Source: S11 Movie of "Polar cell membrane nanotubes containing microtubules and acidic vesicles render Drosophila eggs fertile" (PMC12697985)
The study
The authors film and genetically manipulate the polar cells, two specialised follicle cells at the centre of the border cell cluster, in late Drosophila egg chambers. They study a thin polar cell protrusion associated with the micropyle, the eggshell opening used by sperm, and test what its cytoskeleton contributes.

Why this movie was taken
It is a single-manipulation test without drug. A cultured stage 12 egg chamber overexpresses Spastin, a protein that depolymerises microtubules, in polar cells (upd-Gal4; UAS GFP/UAS spastin; the main text says the reporter is membrane mCD8-GFP). Green is GFP, driven only in polar cells; grey is transmitted light (DIC). Single panel, no printed clock. The caption gives 2 h in total, played at 5 frames per second; the methods give 2 min between frames, which does not fit 26 frames over 2 h, so the interval is uncertain. Scale bar 20 µm.

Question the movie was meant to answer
How do the shape and extent of the GFP-labelled polar cells change over time, if at all, when Spastin alone is overexpressed in them?

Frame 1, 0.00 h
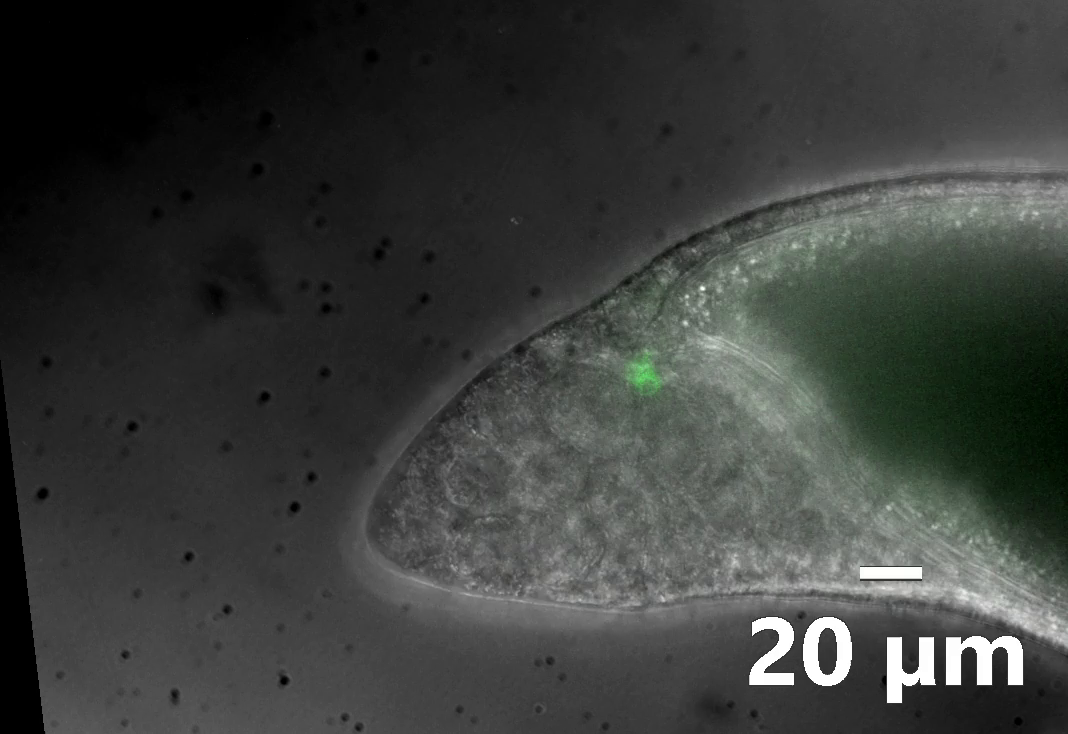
A stage 12 egg chamber is finishing its egg: nurse cells, having emptied most of their cytoplasm into the oocyte, remain as the granular anterior mass, while the yolk-filled oocyte lies behind them under layered follicle cells and forming eggshell. In normal development, border cells carry the two polar cells between the nurse cells to the oocyte's anterior end. There, border and centripetal follicle cells build the micropyle, and a thin polar cell protrusion extends into it, probably keeping the sperm channel open while eggshell is deposited around it.

Spastin severs microtubules, so this experiment asks whether polar cells lacking much of that scaffold can hold their shape and protrusion. The upd driver switches on GFP and Spastin together, so the marked cells are the manipulated ones, although the frame does not show microtubule loss itself.

The polar cells now form one compact, slightly irregular cluster about 12 µm across, on the nurse cell side of the oocyte's anterior tip, so they have reached roughly the right place. They already carry a blunt GFP-positive bump, about 2 µm long, toward the boundary between the follicle layers. This may be the start of the protrusion, or the base of one whose thinner part is out of focus; no long process reaches the oocyte. The diffuse signal in the oocyte is probably yolk autofluorescence, since the driver is restricted to polar cells.

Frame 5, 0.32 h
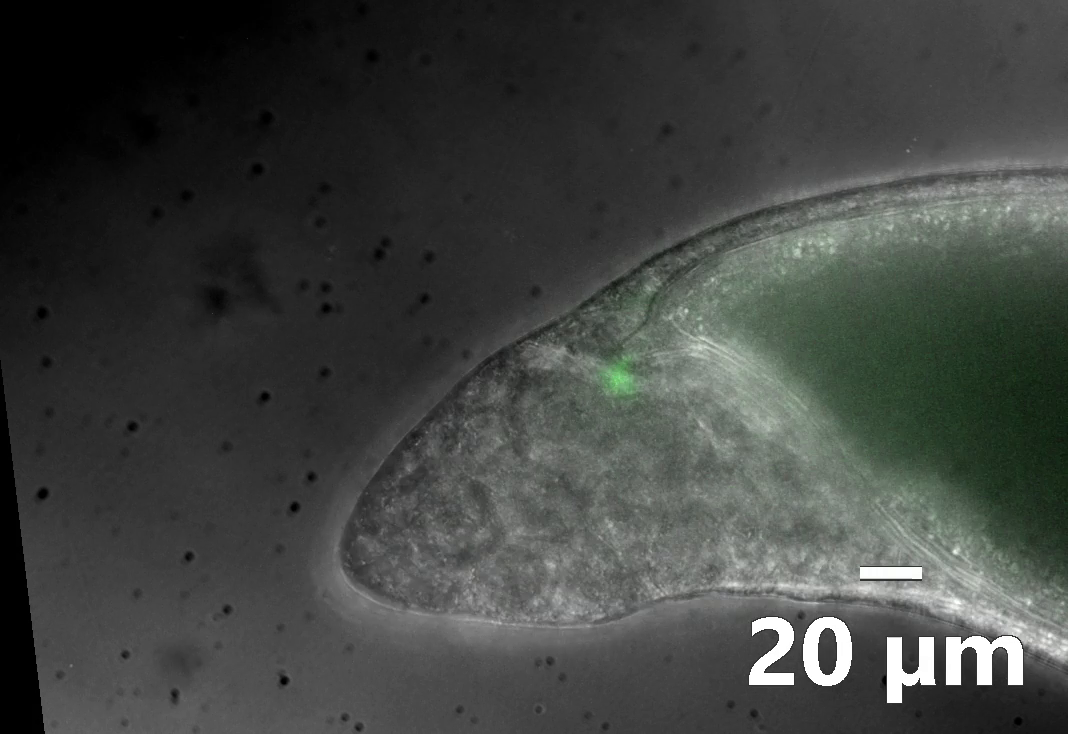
The polar cells stay together as one compact cluster and keep the small GFP-positive bump, which projects only about 2–3 µm and does not clearly lengthen over this interval. It points along the dark boundary between follicle layers that runs down toward the cluster, as expected for a protrusion starting at the future micropyle. The cluster lies about 8 µm further anterior, but the nurse cell end and the oocyte's anterior margin advance by a similar amount, while particles outside the chamber stay put. The polar cells are therefore probably carried by the surrounding tissue rather than migrating. Chamber elongation, bending or sliding could each do this; the deepening indentation on the opposite side argues for some real deformation, perhaps from remodelling or sheath contraction.

The follicle layers and forming eggshell now show more clearly as boundaries converging beside the polar cells, which supports their placement at the presumptive micropyle. Attachment to border and centripetal cells would explain how they keep this place as the tissue moves. If Spastin has depleted their microtubules, the cell bodies are still holding together and the bump persists, though a thinner or out-of-focus continuation cannot be excluded.

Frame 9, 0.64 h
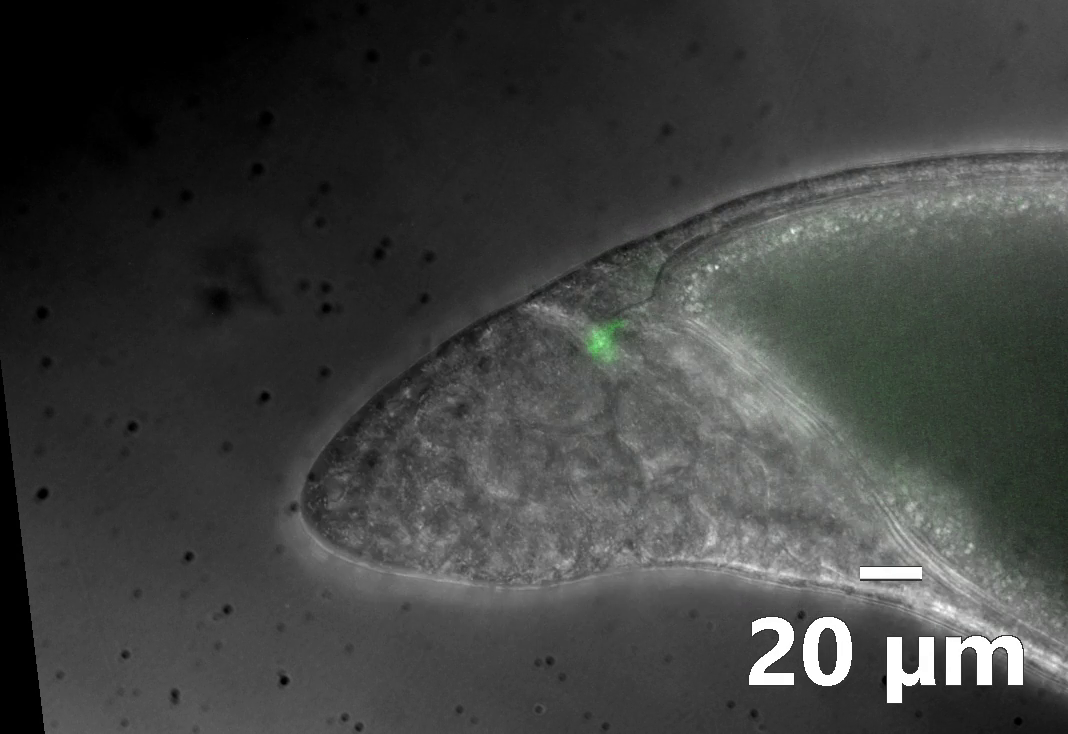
The polar cells are drawing their oocyte-facing bump out into a short process. It becomes longer and narrower between about 0.40 and 0.64 h, when its tip lies about 9–10 µm from the cluster's centre and roughly 4 µm beyond the outline of the cell bodies. It points to the bend where the follicle layers and eggshell boundaries converge at the oocyte's tip, as expected for a micropyle protrusion, and it turns with that boundary as the chamber moves.

The polar cells could be extending it, perhaps on actin with residual microtubules, or neighbouring cells could be drawing out membrane already attached at the micropyle. Some of the change may also be an older process coming into focus, since nurse cell boundaries sharpen over the same interval. Spastin expression therefore does not exclude a short process here, though microtubule loss remains unmeasured.

The cell bodies move about 12 µm with the chamber but stay about the same distance from the nurse cell tip, which swings further, so the anterior end is probably pivoting or bending and carrying them along.

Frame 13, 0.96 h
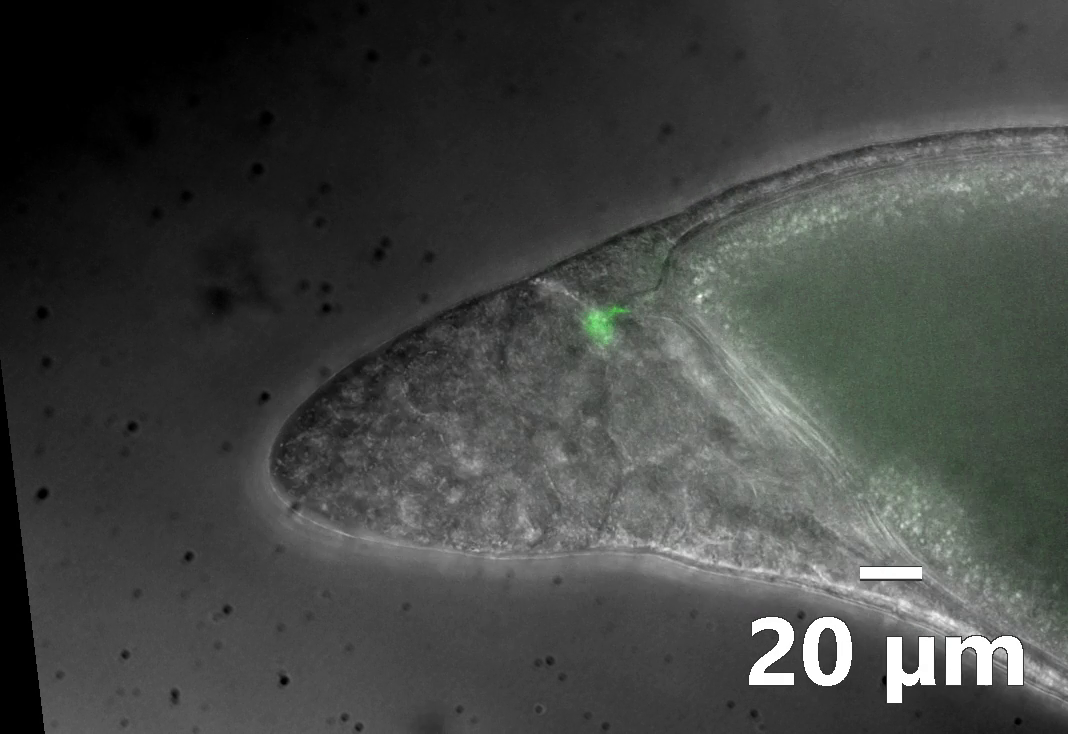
The polar cells keep their short process and lengthen it by little more than 0.5 µm. Its tip now lies about 10 µm from the centre of the cell bodies, roughly 5 µm beyond their outline and still short of the oocyte. Its outer part looks thinner and more sharply defined by 0.80–0.96 h, and is now as bright as or brighter than the cell bodies, so more membrane may lie there or that part may be in better focus. Its persistence in every frame weakens the idea that it only passed briefly through focus, but does not show whether the cells extended it. Probably actin, remaining microtubules or attachment to neighbouring cells holds it in place; a finer continuation beyond the visible tip could be missed.

The nurse cell end swings about 15–17 µm, while the polar cells and oocyte's anterior tip shift only about 5–6 µm together. The polar cells therefore seem anchored at the presumptive micropyle rather than to the nurse cell mass, probably through border and centripetal cells. The nurse cell compartment also becomes slightly longer and narrower, and its indentation flattens, so it is deforming as well as pivoting, perhaps through sheath contraction or continued nurse cell regression.

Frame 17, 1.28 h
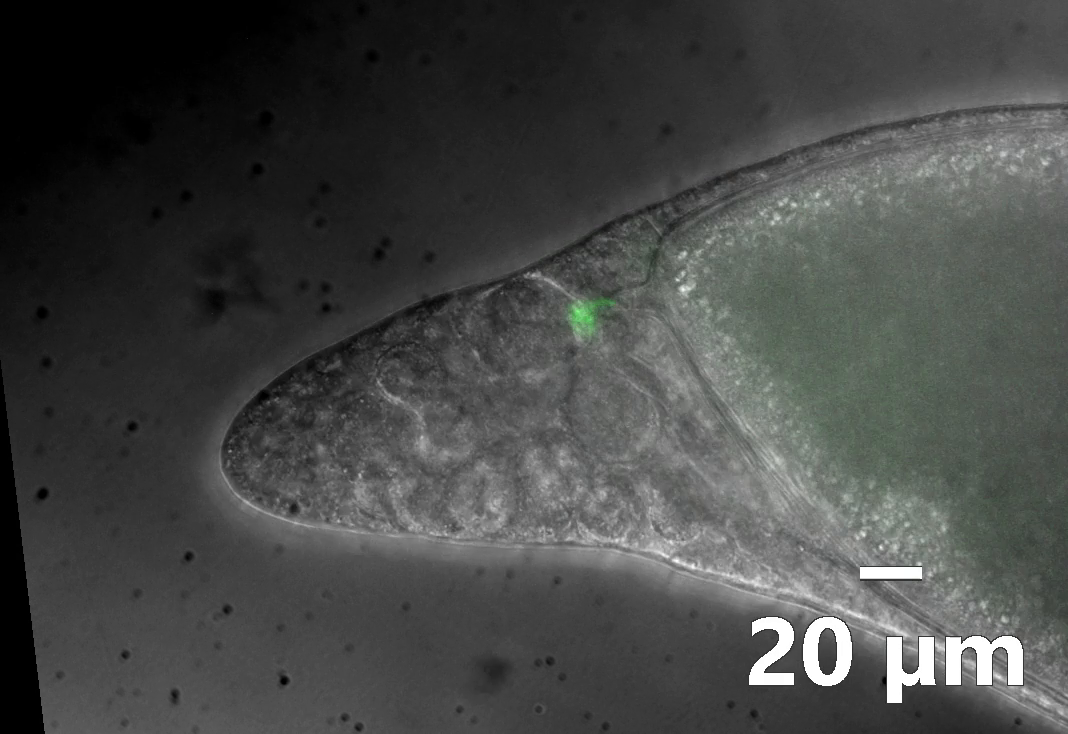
The polar cells keep a short process while the anterior egg chamber goes on reshaping around them. Its tip lies about 11 µm from the centre of the cell bodies, with perhaps 0.5–1 µm of further lengthening and no retraction. Its outer segment shines about twice as brightly as the cell bodies at 1.12–1.20 h, then matches them again at 1.28 h. So brief a change is more likely tilt or focus than membrane gathering at the tip. Actin, surviving microtubules or attachment to neighbours could support the process, allowing at most slow elongation. A faint haze lies farther along the boundary at the oocyte's tip, but no continuous GFP-positive membrane joins it to the process, so autofluorescence or out-of-focus signal is as likely as an extension.

The nurse cell tip advances about 16 µm, while the polar cells and the oocyte's anterior end shift together by about 5–6 µm. The nurse cell compartment therefore lengthens by roughly 10 µm and tapers more, which again supports anchoring of the polar cells at the presumptive micropyle. Rounded outlines, perhaps nurse cell nuclei, become clearer, through tissue regression, rotation or a change in focus.

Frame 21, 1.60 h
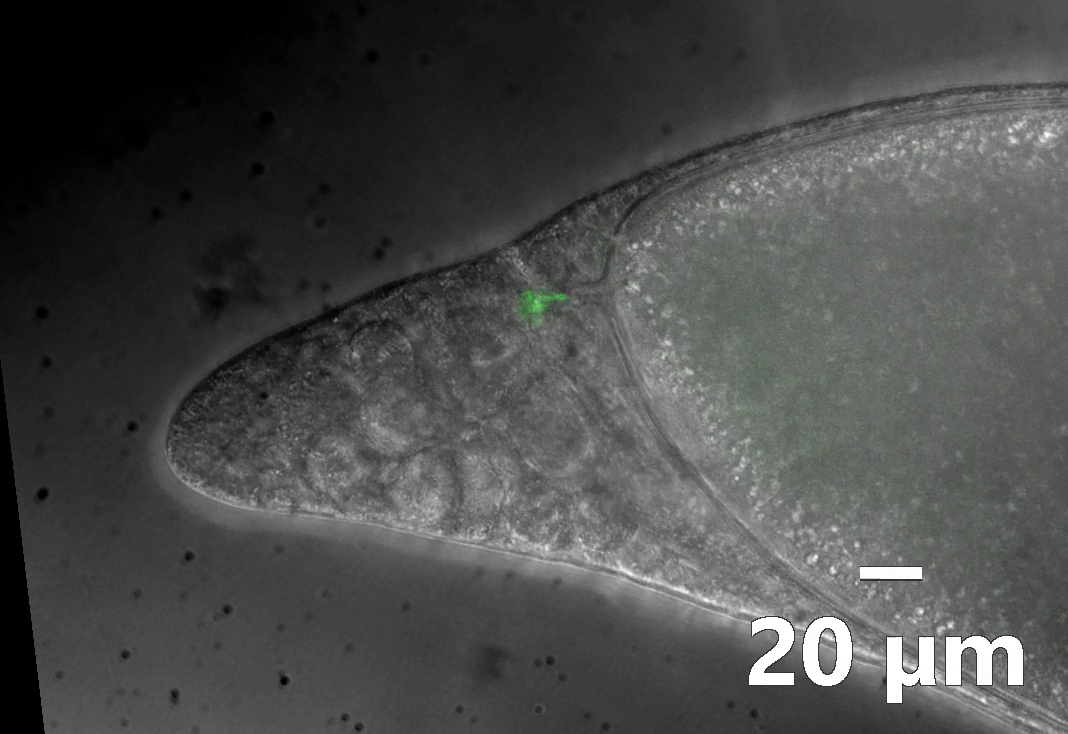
The polar cells keep their short process while the whole anterior egg chamber moves under them. Its tip stays about 10–11 µm from the centre of the cell bodies, some 5–6 µm beyond their outline. The process has turned to point more directly at the oocyte, into the narrow neck where the follicle and eggshell boundaries meet at its tip, now clearer in DIC. The boundary turns by a similar amount, so the tissue is probably reorienting the process. About 15 µm of that path carries no resolvable GFP-positive membrane, so over this interval the process does not measurably advance, though a thinner continuation could be missed.

Nurse cell tip, polar cells and oocyte tip all shift about 14–18 µm together past stationary particles, so sliding or rolling of the chamber dominates, with little further lengthening of the nurse cell compartment. The oocyte's anterior face also becomes more curved, through reshaping or a changed viewing plane. The process survives this movement, consistent with attachment at the presumptive micropyle.

The faint haze at the oocyte boundary fades and returns with the diffuse oocyte signal, making autofluorescence likelier than polar cell membrane.

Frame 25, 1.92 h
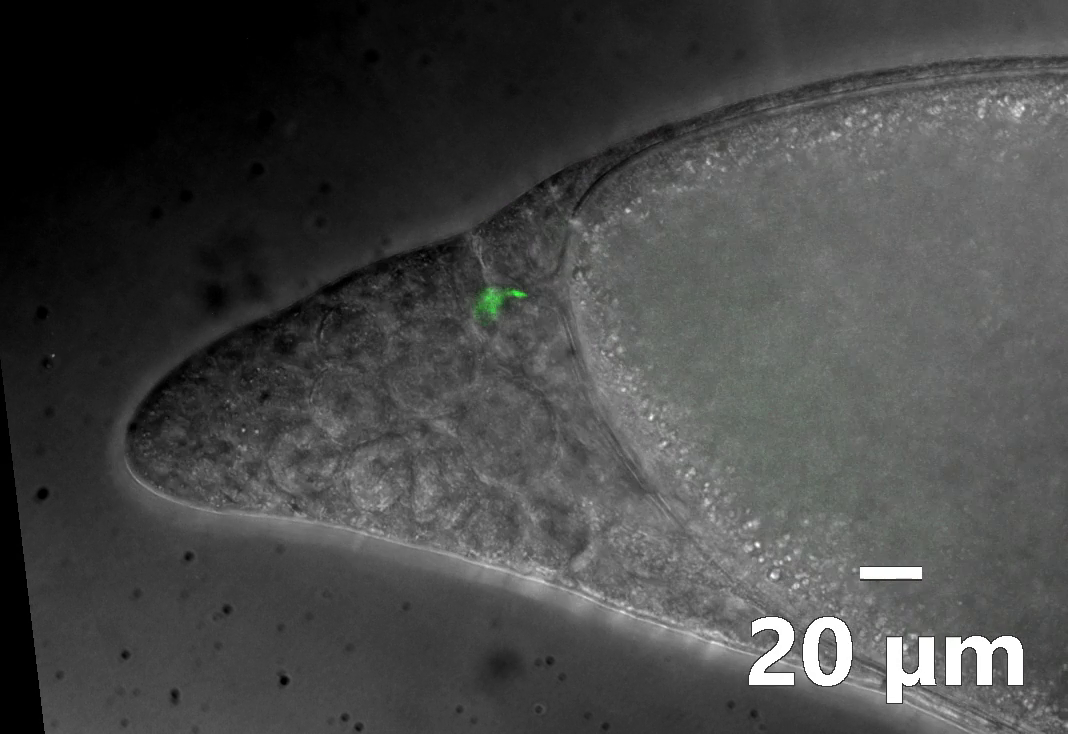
The polar cells lengthen and expose more of their process. Between 1.60 and 1.92 h its tip moves from about 10–11 to 12 µm from the centre of the cell bodies, and the part beyond their outline rises from about 5.5 to nearly 8 µm. Its form changes too: from about 1.76 h the neck is distinctly narrow and the outer segment is again about twice as bright as the cell bodies, and by 1.92 h the process arches from a smaller, more obliquely elongated cell body. The cells may be extending slowly, with body membrane drawn into the process, or neighbours attached at the tip may be stretching it. Tilting into the plane of focus could mimic part of this, but a steady gain from frame to frame favours at least some real elongation.

Nurse cell tip, polar cells and oocyte front again travel about 13–16 µm together, so the cluster remains carried by its tissue. Large rounded outlines, probably nurse cell nuclei, sharpen and then blur while the yolk rim fades, which favours rolling of the chamber.

The process now stops roughly 12 µm short of the oocyte, closer than at 1.60 h. Spastin expression alone has therefore not abolished or arrested the process, though without a microtubule marker its effect on microtubules cannot be judged.

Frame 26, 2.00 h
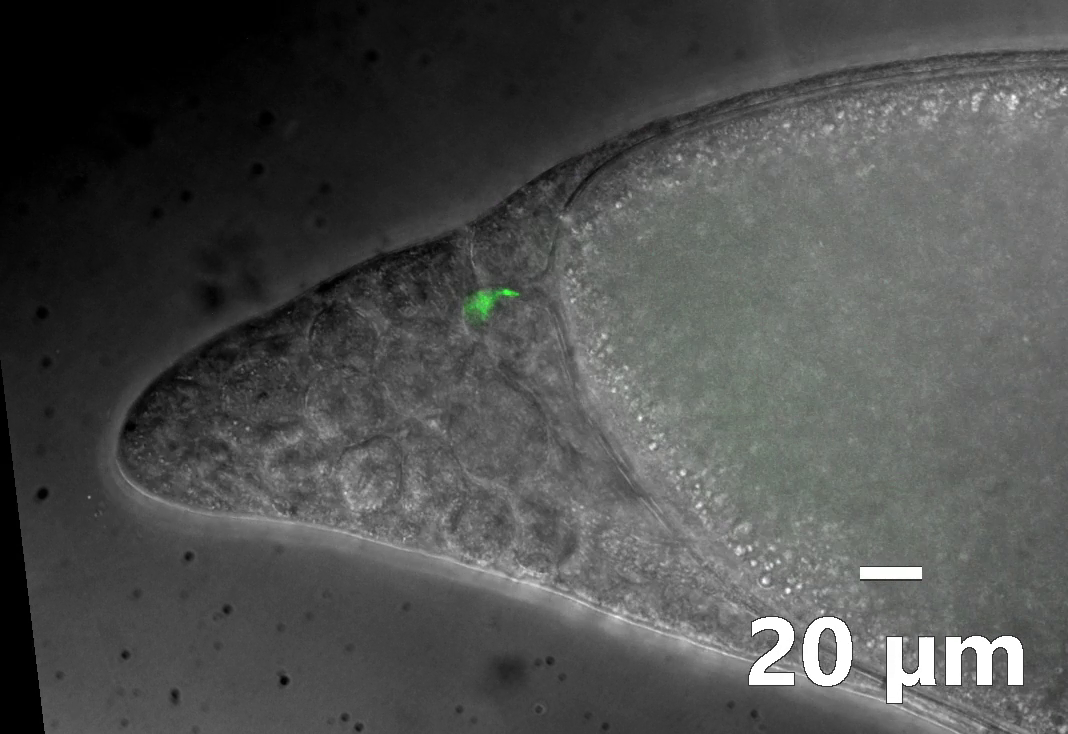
The polar cells end the recording with the process still in place. The arched, narrow-necked process differs from the previous frame by no more than about 1 µm, within measurement error, and still stops roughly 10–12 µm short of the oocyte. Polar cells, nurse cell tip and oocyte front all shift about 3 µm together, so the chamber is still carrying the cluster. Rounded nurse cell outlines and the layered boundary at the oocyte sharpen again, consistent with continued slight rolling or a focus change.

Across the movie, the Spastin-expressing polar cells turned a bump of about 2 µm into a narrow process extending roughly 6–8 µm beyond the cell bodies, by slow, uneven lengthening that continued late and without collapse. Polar cells without Spastin take a similar course in companion recordings over the same number of frames, ending with processes of about 10–12 µm. Actin, residual microtubules or attachment to neighbours could sustain growth here. Spastin alone is therefore compatible with process formation; the somewhat shorter result may reflect a mild effect or ordinary variation between chambers, and this movie cannot show how many microtubules remain. If frames were 2 min apart, it covers only about 50 min.

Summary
In normal development, border cells bring two polar cells to the oocyte's anterior end. There, border and centripetal follicle cells build the micropyle around a thin polar cell protrusion, which probably keeps the sperm channel open. Here the polar cells express Spastin to deplete the microtubules that could support that protrusion.

At 0.00 h the polar cells form a compact cluster about 12 µm across with a bump of about 2 µm. From about 0.40 h the bump is drawn out into a process that extends roughly 4 µm beyond the cell bodies by 0.64 h and 6–8 µm by 2.00 h, with a pause around 1.28–1.60 h. Its neck narrows and its outer segment becomes brighter than the cell bodies, briefly at 1.12–1.20 h and again late. A gap of about 10–15 µm remains between its tip and the oocyte.

The cells travel more than 50 µm, mostly carried by the chamber, while the nurse cell compartment lengthens and tapers. The process turns with the follicle boundary and keeps pointing at the presumptive micropyle. Attachment there probably keeps the cells in place, and actin, surviving microtubules or neighbours could sustain the process.

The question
The Spastin-expressing polar cells change from a compact cluster with a bump (0.00 h) to one with a short process (0.64 h) that lengthens slowly and unevenly to the end (2.00 h). The distance from cluster centre to process tip rises from about 7–9 to 12–13 µm, with most of the gain after 0.64 h, while the cell bodies look smaller. I saw no collapse or separation.

Two companion chambers without Spastin also form and lengthen a process over the same number of frames, to about 10–12 µm beyond the cell bodies. Spastin alone therefore does not prevent the process; it may be slightly short, but so few chambers cannot separate that from normal variation or a different starting stage. In another companion movie, Spastin plus 66 µM nocodazole leaves a cluster without a distinct thin process, which suggests that residual microtubules support it here. Focus or tilt could contribute to the apparent growth, and a very thin continuation could be missed. Without a microtubule marker, the loss of microtubules is unmeasured. The interval is uncertain, so rates are not known and the record may span under an hour.

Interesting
1. The process develops a narrow neck and an outer segment up to about twice as bright as the cell bodies (1.12–1.20 h, and again 1.76–2.00 h). Membrane may be gathering distally, or attached neighbours may be stretching the neck. Confidence is low, because the contrast disappears at 1.28 h and tilting could look similar. Test with z-stacks, F-actin and microtubule reporters, and laser cutting of the neck to look for recoil.

2. In DIC, a narrow boundary continues from the process toward the oocyte without resolvable GFP-positive membrane (1.60 h). A companion chamber without Spastin also ends with a gap of about 14 µm, so the gap alone is not a defect; the process may simply be still growing at this stage. Whether Spastin-expressing cells eventually close it is open. Test with longer recordings, high-resolution membrane imaging, electron microscopy of the channel and fertility of the resulting eggs.

3. The nurse cell compartment extends: its tip-to-polar-cell distance rises from about 102 to 128 µm, while the oocyte's anterior face becomes more rounded. A companion chamber without Spastin lengthens similarly, so this is probably not caused by Spastin. Nurse cell regression, sheath contraction or follicle cell squeezing could contribute. Confidence in the shape change is moderate, because rolling alters the optical section. Test with 3D volume measurements and by removing the sheath or inhibiting myosin.

